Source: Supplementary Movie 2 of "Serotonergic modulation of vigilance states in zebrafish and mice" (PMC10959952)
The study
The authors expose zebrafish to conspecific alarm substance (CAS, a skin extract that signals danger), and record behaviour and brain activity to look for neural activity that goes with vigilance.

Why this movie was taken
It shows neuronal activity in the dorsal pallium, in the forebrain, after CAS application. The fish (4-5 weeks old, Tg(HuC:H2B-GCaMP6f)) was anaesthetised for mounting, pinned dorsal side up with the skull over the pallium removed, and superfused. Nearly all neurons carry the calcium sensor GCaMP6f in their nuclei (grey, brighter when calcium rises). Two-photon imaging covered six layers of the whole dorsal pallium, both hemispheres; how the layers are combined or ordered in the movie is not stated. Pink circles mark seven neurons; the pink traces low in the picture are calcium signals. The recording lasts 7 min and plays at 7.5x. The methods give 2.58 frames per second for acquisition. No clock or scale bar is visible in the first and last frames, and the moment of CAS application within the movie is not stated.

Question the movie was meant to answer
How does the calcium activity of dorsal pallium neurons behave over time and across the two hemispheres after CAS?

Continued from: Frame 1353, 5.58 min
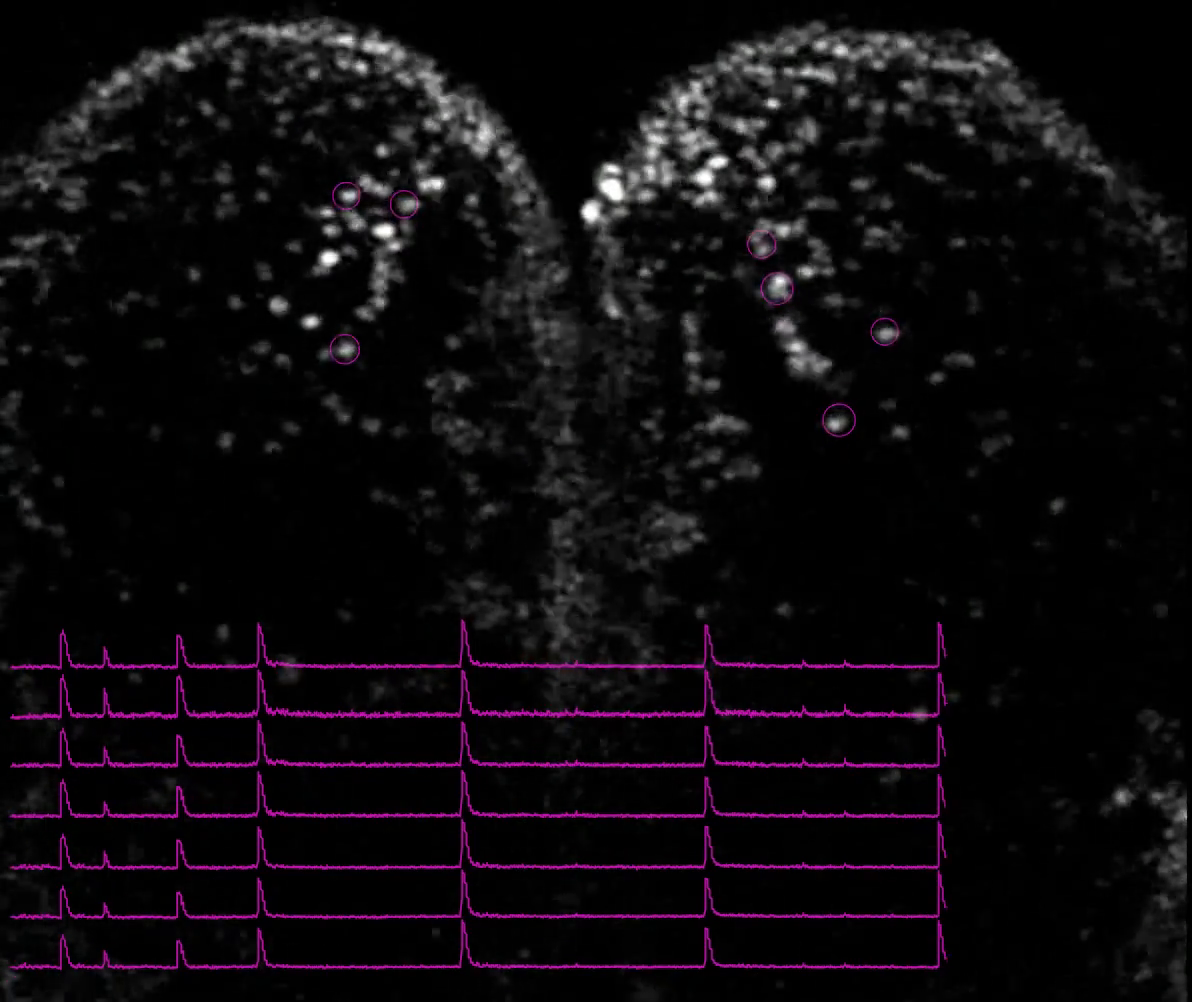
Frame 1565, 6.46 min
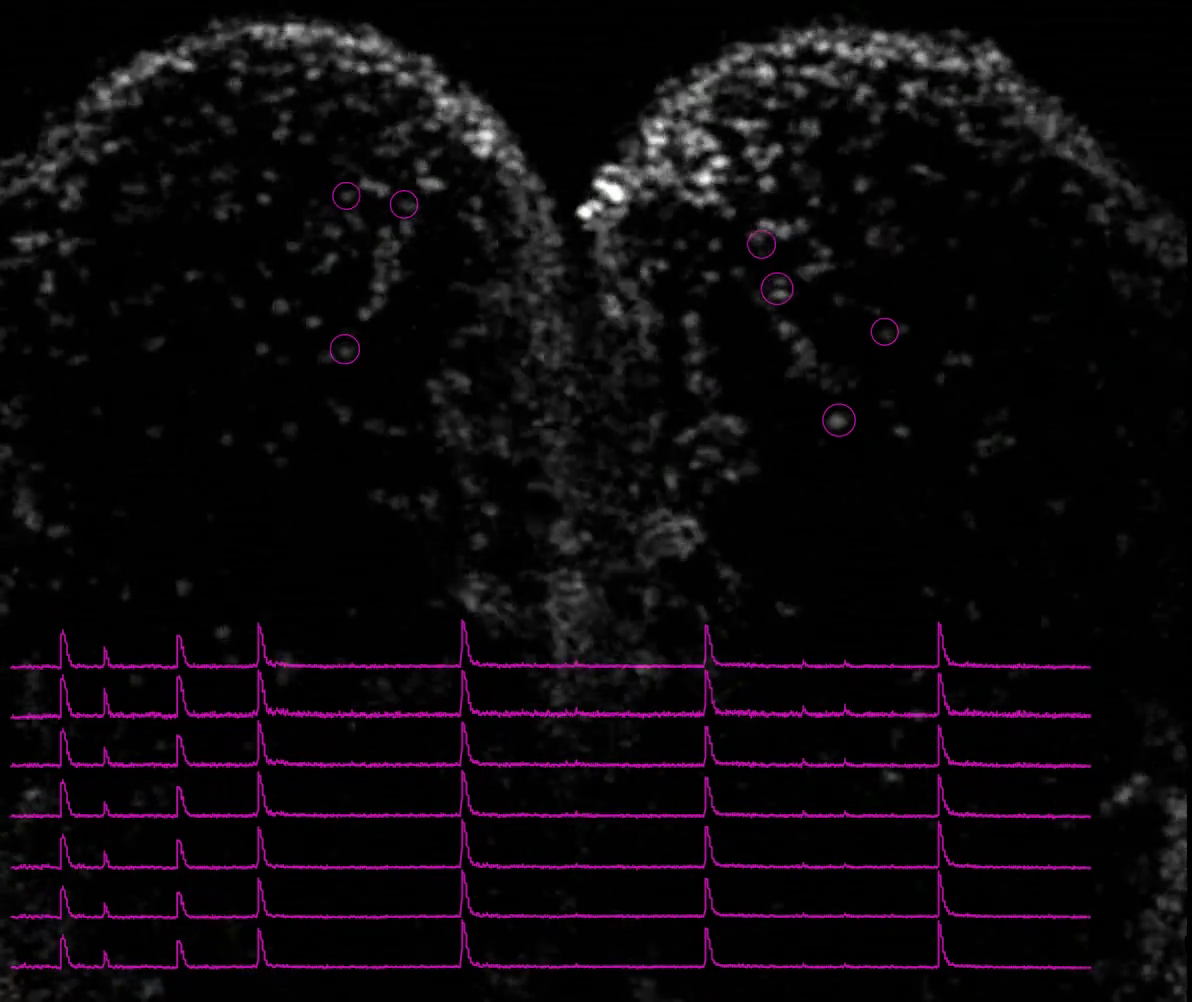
The circled ensemble completes its seventh burst within several seconds and then stays silent in both hemispheres, for about 55 s since ignition. The traces settle to flat baselines, and the arc, string and scattered deeper cells fade too. Unlike the pause after the sixth burst, no ripples stand out, so weak attempts are not a regular step between bursts. A silence this long still fits the recent spacing of 70 to 85 s.

Other pallial neurons stay active, but less than before. Lateral rim cells on the four-cell side relight within about 9 s, and the three-cell side's lateral cluster follows later. A solitary lateral neuron on that side is bright for roughly 10 s, then fades. The rim of the three-cell side stays weaker than in any earlier pause, while the other side loses less, so the two hemispheres' rims are becoming unequal; reduced firing is one reading, but bleaching or slow settling of that surface could also do this. By the end, the rim is subdued on both sides without a burst, so rim dimming does not require ensemble firing.

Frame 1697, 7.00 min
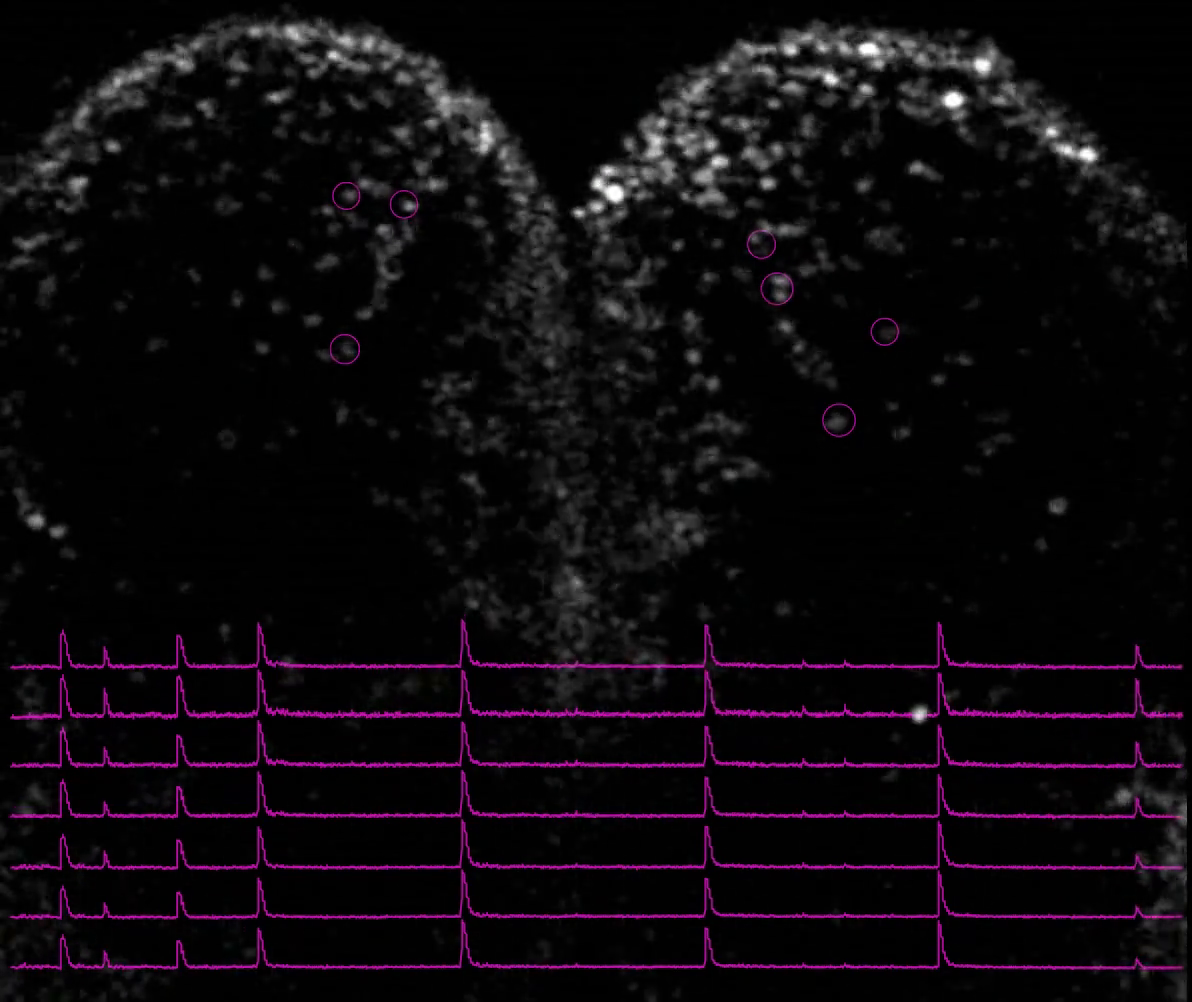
The ensemble fires an eighth time, about 70 s after the seventh burst, but only a small part of it, and on one side. All seven traces rise together, the upper ones from about 40% to three quarters of their usual height and the lowest three about a quarter or less. In the tissue, however, only the upper circled pair on the three-cell side and a few neighbours in the arc flash; the lowest circled cell there, all four circled cells opposite and the string do not change. The traces therefore cannot stand for the circled nuclei in view one to one, and they overstate how bilateral this event is. The responding cluster is the one that stirred weakly after the sixth burst, so it may be the most excitable part of the network, here failing to recruit the rest and the other hemisphere.

A similar wait preceded the full fifth burst, so my idea that size follows recovery saturating after about 30 s now looks too simple. Trigger strength, excitability or commissural coupling probably varies.

Rim neurons surge around the onset, most strongly on the four-cell side, where the ensemble stays dark, then sink on both sides within a few seconds. Many relight on the four-cell side at the end without the ensemble.

Over 7 min, these neurons show recurring, brief bursts, bilateral in all but this last, rather than sustained firing. That could support lasting vigilance, but without the application time it cannot be attributed to CAS.

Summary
The dorsal pallium contains a distributed assembly of neurons that fires in brief, recurring bursts, usually shared by both hemispheres. Nuclear GCaMP6f reports each burst as a jump in calcium within about a second and a decay over several seconds. Bursts occur at about 0.31, 0.56, 1.00, 1.48, 2.70, 4.15, 5.55 and 6.73 min. The gaps lengthen from about 15–30 s to about 70–90 s. Besides the seven circled cells, roughly a hundred neurons follow the bursts, including the arc, the string, the midline column and scattered deeper cells. Burst spread varies: the fifth and seventh reach nearly all of these, the second about a quarter. The eighth is confined to a small cluster on the three-cell side, although all seven traces rise. Two faint ripples near 4.74 and 4.98 min are likewise limited to that cluster.

Rim neurons change activity between bursts, and the rims of the two hemispheres rise and fall together. They surge at or just before burst onset, then sink below their usual level for about 5 s or longer. Many equal surges ignite nothing, so rim and assembly are coupled but not locked. Recurrent excitation, a common input and commissural coupling could each explain the synchrony; in zebrafish slices, pallial signals do cross in the anterior commissure [PMC5567264]. Slow recovery may limit bursting, but it does not predict the weak eighth burst.

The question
The movie answers this partly. It shows clearly that the chosen neurons are episodically active for 7 min, with silence between bursts rather than sustained firing, and that seven of eight bursts recruit both hemispheres. The dark cells at 0.00 min, the bilateral bursts at 1.49 and 2.72 min, the silence at 5.08 min and the complete traces at 7.00 min support this. The one-sided event at 6.73 min shows that synchrony across the midline is not obligatory.

It does not show that CAS causes or changes the bursts, because the application time is unknown and no baseline or control is shown. The seven cells may have been chosen for their synchrony, so they do not represent the whole pallium. The traces do not match the circled nuclei in weak bursts; how the layers were combined may explain this. No behaviour is recorded here, so a link to vigilance remains a hypothesis.

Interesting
First, weak bursts leave cells out rather than dimming all equally. The upper three-cell-side pair flashes strongly in every burst and stirs in both ripples, while the lowest circled cell on each side drops out at 0.56 and 6.73 min. This cluster may be the easiest part to excite, and failure to spread could give one-sided events. Confidence is high for the pattern in view and low for its cause. Faster imaging, photostimulation of the cluster and cutting the commissure could test this.

Second, gaps between bursts lengthen and then level off. A stimulus-evoked rise in excitability may be fading, or the preparation may be settling. Confidence is high for the pattern and low for its cause. Longer recordings with timed CAS, control water and blocked olfaction would separate these. They would also test whether explosive bursts are hyperexcitability from the dissection.

Third, the rim surges with burst onset and is then suppressed. Shared drive followed by inhibition is one reading. Nuclei move very little and midline neurons do not dip, which argues against a simple focus change, but small movement of the surface is not excluded. Confidence is moderate for the sequence, seen at most bursts, and low for inhibition. Volumetric imaging with a calcium-insensitive nuclear marker, then GABA receptor blockade, could test it.

